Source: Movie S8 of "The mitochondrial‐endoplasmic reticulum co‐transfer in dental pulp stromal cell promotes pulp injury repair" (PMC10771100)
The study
The authors co-culture healthy (donor) dental pulp stromal cells (DPSCs) with DPSCs injured by the bacterial product LPS, and ask whether mitochondria pass between cells and whether contacts between mitochondria and the endoplasmic reticulum matter for this.

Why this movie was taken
It is one of a set recording mitochondrial motility under different conditions. The caption reads "mitochondrial transfer donor DPSCs (10 μg/mL LPS)". It is unclear whether this dose was given to the filmed donor cell or to the injured recipient cells co-cultured with it; elsewhere the paper describes LPS-injured recipients at this dose. Red is mito-mRFP, labelling mitochondria; no other channel is visible in the first and last frames. Single panel, live confocal imaging; cells probably human (the paper also uses rat DPSCs). The methods give a 15 s interval for live imaging, not confirmed for this file, which has about 18 distinct frames. No clock or scale bar is visible.

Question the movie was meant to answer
How do the labelled mitochondria behave over time in a donor DPSC under this LPS condition?

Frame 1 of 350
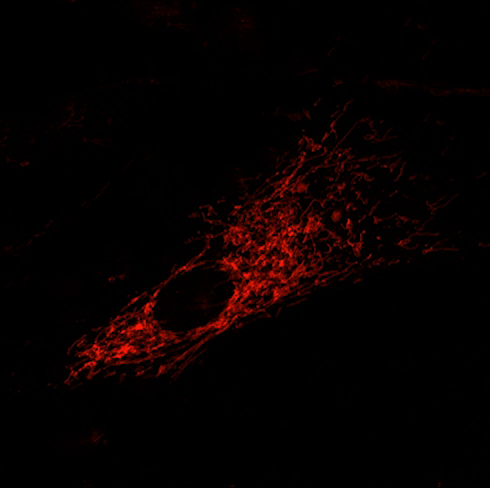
This donor DPSC holds its mitochondria in a dense, mostly tubular network. The mito-mRFP-labelled organelles wrap an unlabelled oval nucleus and crowd most heavily on the side facing the cell's broad end, probably around the microtubule-organising centre. From there the network thins into separate filaments that fan through the broad end, while a smaller dense group fills the narrow end. Many peripheral tubules lie along the cell's long axis, as expected if they follow microtubules, which are not labelled here.

In other mammalian cells, kinesin and dynein, linked through Miro and TRAK adaptors, haul mitochondria along these tracks (PMC10011603), while fusion and fission reshape them, often at ER contacts. Delivery to the periphery could supply mitochondria for transfer through nanotubes, vesicles or other contacts. LPS, usually sensed through TLR4, fragments and swells mitochondria in dental pulp stem cells (PMC12622442) and might also stall them; the movie asks how they move under this condition.

For now the network is not broadly fragmented, although short pieces and a few rounded bodies sit among the tubules of the broad end. These could be swollen or clustered mitochondria. Faint mitochondria beyond this cell probably belong to dimmer or out-of-focus neighbours; without a recipient marker they cannot be called transferred, and one frame cannot show motility.

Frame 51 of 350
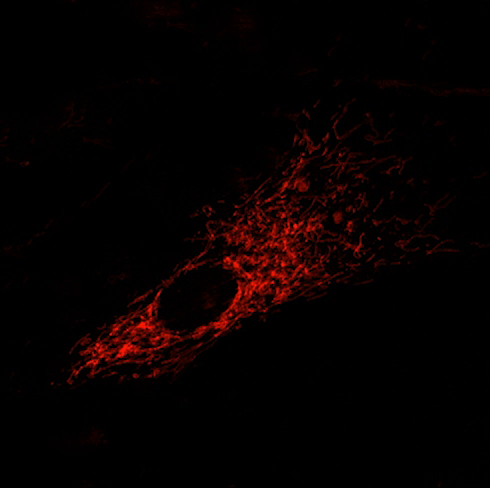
The donor cell keeps its mitochondrial network in place while remodelling it locally, so the organelles are mobile but mostly not travelling far. In the broad end, thin tubules bend and change their contacts: near the outer edge, two filaments now meet in a V, and beside the nucleus a tubule has curled into a hook. These may be new junctions made by fusion or simply overlapping tubules; without a matrix-mixing test the movie cannot tell. Short-range motor pulling along microtubules, plus cytoplasmic jostling, probably drives this, with the densely packed perinuclear mitochondria held by crowding and tethers, perhaps including ER contacts.

The nucleus and surrounding mitochondria shift slightly together toward the broad end while the faint neighbours keep their positions, so part of the displacement is movement of the cell itself rather than organelle transport. Long filaments below the nucleus fade, more likely through leaving focus than breaking down. The rounded bodies persist, most tubules stay intact, and no labelled mitochondrion is seen leaving the cell.

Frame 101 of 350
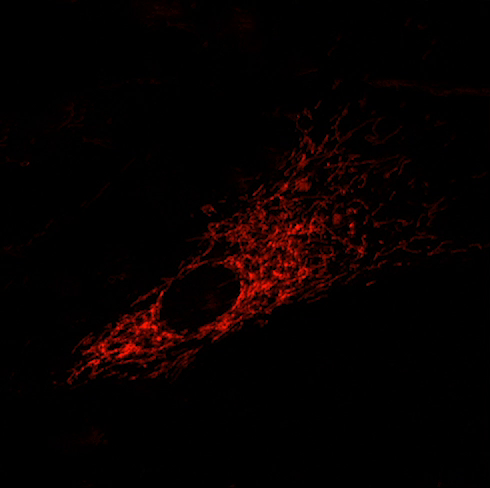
The donor cell now extends one mitochondrion toward its margin while reshaping most others in place. Near the outer edge of the broad end, the outer arm of the V lengthens by roughly a sixth of the nucleus's length, past the tubule that had hung from its end; that tubule first comes away, then lies beside the arm again. Kinesin pulling a thin tubule out along a microtubule would fit, as in dynamic tubulation driven by KIF5B in other cells (PMC7478960), though no motor is labelled. Nearby, short pieces outline a small loop.

At the far tip, a straight filament breaks midway through the interval, and its outer piece slides outward toward the outermost segment. Fission is likely, unless the middle only left focus. None of it is seen crossing into another cell.

The strands beneath the nucleus stay visible midway, then show a gap between the narrow-end group and the perinuclear mass, through fission, retraction or a focus shift. The hook beside the nucleus persists, while a small ring at the cell margin becomes a compact patch, perhaps by coiling or swelling.

The nucleus again shifts slightly toward the broad end while the neighbours stay put. Most tubules remain intact, giving no sign of widespread fragmentation or arrest under this LPS condition.

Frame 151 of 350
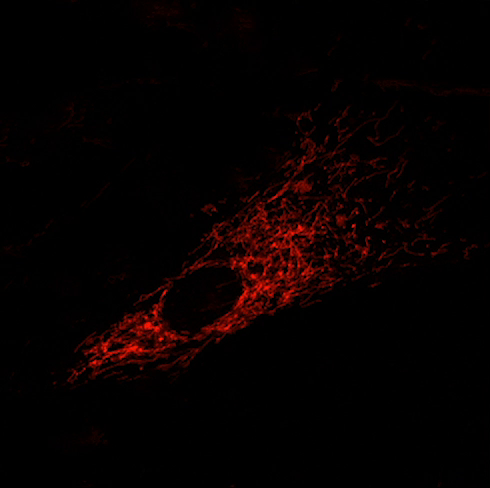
The donor cell keeps pulling one tubule outward while the rest of its network moves over short distances. The outer arm of the V lengthens again, by roughly a third of the nucleus's length, and stays continuous as it grows, which favours active extension along a microtubule over a focus change. The tubule that lay beside it now joins it in a Y, opening its own loop into a wide curve. At the far tip, the broken-off piece first meets the outermost segment, then the two read as one short, bent piece set apart from its neighbours, perhaps after end-to-end fusion. Nothing passes into another cell.

Beneath the nucleus, thin tubules again span much of the gap between the narrow-end group and the perinuclear mass, so the earlier gap more likely reflected sliding or a focus change than lasting fission. Along the cell margin beside the nucleus, tubules have straightened and lined up with the long axis, as expected if motors draw them along microtubules. The small loop near the outer edge persists.

Beside the nucleus, the packed network has opened around a small, rounded mitochondria-free pocket, perhaps displaced by an unlabelled organelle such as a vacuole or lysosome. Tubules still predominate, so the network is neither stalled nor collapsing.

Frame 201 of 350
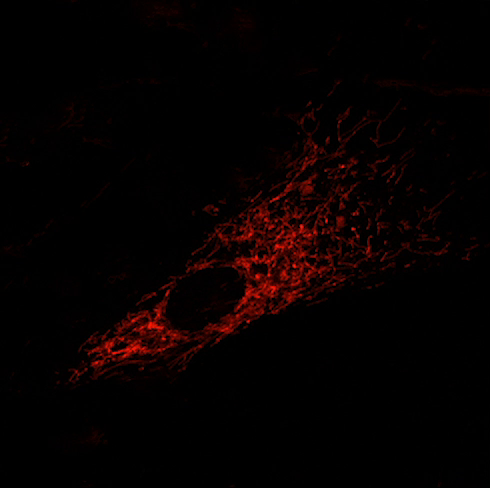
The donor cell seems to be creeping toward its broad end, carrying its mitochondria along while it rearranges them locally. The nucleus, the mitochondria around it and the narrow-end group shift slightly the same way, while faint structures in neighbouring cells still stay put. Slow migration or cytoskeletal contraction could drive this.

In the broad end, the tubules now change shape more than they travel. Near the outer edge, the extended arm of the V gains little further reach but does not retract, and its Y-shaped branch persists, so these contacts look more like lasting junctions than chance crossings. At the base of the V, a short side stub lengthens into a second thin tubule alongside that arm, probably another tubule drawn out along the same path. The small loop persists. The mitochondria-free pocket beside the nucleus also lasts and moves with it, which favours a real obstacle, probably an unlabelled organelle, over a passing gap.

The network between the nucleus and outer edge looks looser, with more short, curved pieces. Some fission is possible, but focus could also explain it; long tubules remain. No transfer is visible.

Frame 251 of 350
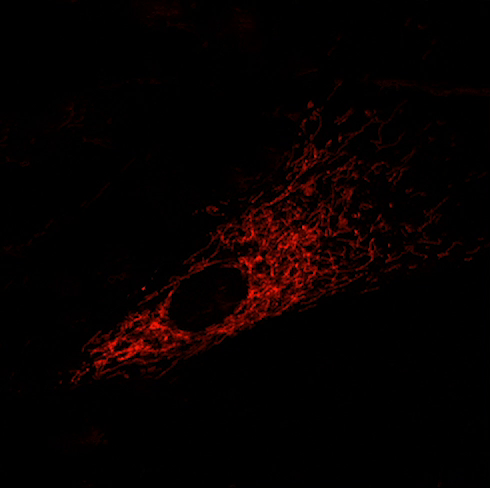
The donor cell keeps its mitochondria tubular and locally mobile while it creeps a little further toward its broad end. Between the nucleus and outer edge, many short, curved pieces now read as thin, longer tubules. This weakens the earlier hint of fission: the pieces may have fused, or a focus shift may have revealed their continuity.

Near the outer edge, the V has lost its upright arm, leaving the long outer arm as a nearly straight tubule beside a separate short piece. Division could explain this, as could one end letting go. The Y-shaped branch on the outer arm holds. The small loop endures, but mitochondria just beyond it now form a compact patch, perhaps by coiling or swelling. At the far tip, the bent piece comes apart into two, probably by fission or by its narrow link leaving focus, and neither half moves outward faster than the cell itself.

The mitochondria-free pocket persists but is smaller. A bright speck appears just outside the margin beside the nucleus, only at the end of the interval, and fainter dots continue from it in a line toward the broad end. The row could be parts of one thin structure crossing the focal plane, perhaps mitochondria in a fine process, or separate vesicles; release from this cell was not seen.

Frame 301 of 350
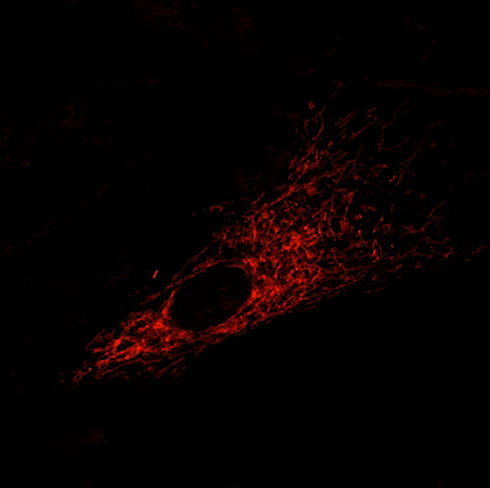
The donor cell still sends some mitochondria outward while most shuffle in place. Near the outer edge of the broad end, a tubule first lengthens toward the margin, then lines up with a short piece already lying further out, so the two now read as one long, nearly straight tubule. Motor pulling along a microtubule fits, perhaps followed by end-to-end fusion, though a focus change could also reveal such length. Another straight tubule now runs across the looser network. At the far tip, an inner tubule that had pointed outward curls back into a hook, while the two outer pieces stay detached and move no faster than the cell, so outward reach is not gained everywhere. The small loop persists, but the mitochondria-free pocket is largely obscured, so it was less durable than it seemed.

Outside the margin beside the nucleus, the speck and one of the fainter dots further toward the broad end both brighten; then the speck fades and only a rod-like body remains bright near that second position. Because both were visible at once, a single compact mitochondrion travelling between them does not explain it; two objects, or one thin structure shifting through focus, fits better. Without a membrane or recipient marker, it is not evidence of transfer.

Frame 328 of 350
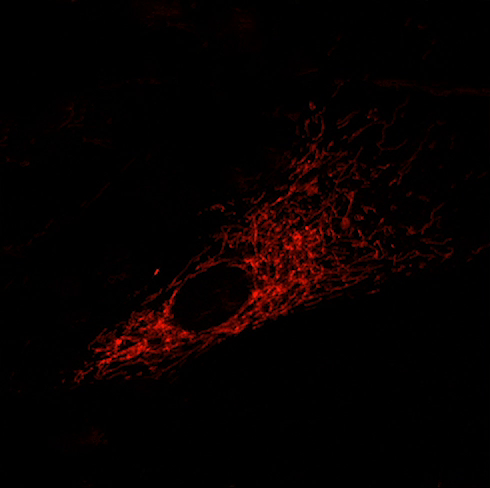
The donor cell continues its local reshuffling right to the end of the movie, with tubules linking in some places and losing continuity in others. Beneath the nucleus, short strands now read as longer filaments running from the narrow-end group toward the perinuclear mass, again suggesting a reversible gap. The straight tubule that crossed the looser network has lost its lower stretch; it may have divided, slid away or left focus. Nearby, a rounded body now sits clearly at the end of a tubule, like a bead on a stalk, so it is probably a swollen or coiled mitochondrial end rather than a free fragment, unless the two merely overlap.

The small loop looks more nearly closed, while the hooked tubule and outer piece at the far tip barely move. The body outside the margin stays near its last position, looking shorter, perhaps from tilting, so rapid directed travel is not evident here. The network remains tubular and motile, with no visible transfer.

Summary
This donor DPSC keeps a mostly tubular mitochondrial network, dense around the nucleus and sparser toward the cell ends, and remodels it locally throughout. Motor pulling along microtubules, anchoring, and perhaps fusion and fission probably drive this, though only mitochondria are labelled. By frame 51 filaments near the outer edge of the broad end met in a V. Between frames 51 and 151 its outer arm grew toward the margin by nearly half the nucleus's length, joined a neighbour in a Y, and kept that reach to the end. A small loop outlined by 101 lasted to 328. Strands beneath the nucleus separated around 101 and spanned the gap again by 151. At the far tip a filament broke by 101, its outer piece met the outermost segment by 151, and the product split in two by 251. A mitochondria-free pocket beside the nucleus appeared by 151 and was largely obscured by 301. Meanwhile the nucleus advanced toward the broad end by about a fifth of its length, while neighbours stayed put. The file holds 14 distinct images; if they are 15 s apart, all this took a little over three minutes, but that interval is unconfirmed.

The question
The movie answers partly. The labelled mitochondria stay motile and mainly tubular: they bend, change contacts and slide short distances, with little net redistribution (compare frames 1, 101, 201 and 328). A few tubules do extend toward the margin, one steadily (51 to 151) and one by 301, resembling the KIF5B-driven tubulation described in other cells (PMC7478960). Widespread fragmentation or arrest is not seen, although LPS fragments and swells mitochondria in dental pulp stem cells elsewhere (PMC12622442); this cell may not have been exposed itself. No labelled mitochondrion is seen entering another cell, and without a recipient marker transfer could not be identified. The set's films of a plain DPSC and a donor at 5 μg/mL LPS also show networks without obvious collapse, but one unmatched cell each, without scale or clock, cannot show whether LPS raises or lowers motility. Whole-cell movement and focus changes also limit tracking.

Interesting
The nucleus advances further than the mitochondria at the narrow tip or the rounded bodies in the broad end. This could be migration or contraction pulling the nucleus forward within the cell. I am fairly sure of the movement, not its cause. Membrane and actin labels, with myosin II inhibition, would test it; motility measurements should subtract this movement.

A bright speck with a row of fainter dots appears outside the visible network beside the nucleus at frame 251, and a rod-like body lies further along the row by 301 and at 328. These could be mitochondria in a thin protrusion, released vesicles, or a neighbour's organelles. Both positions were lit at once, so one compact travelling body is unlikely; my confidence in any identity is low. Faster z-stacks with donor and recipient membrane dyes would separate them.

Two rounded bodies in the broad end persist and shift with the cell; one appears attached to a tubule at 328. They could be swollen or coiled mitochondria, or mitochondria in lysosomes. Persistence is clear, identity is not. Super-resolution imaging with membrane-potential and lysosome markers would help.

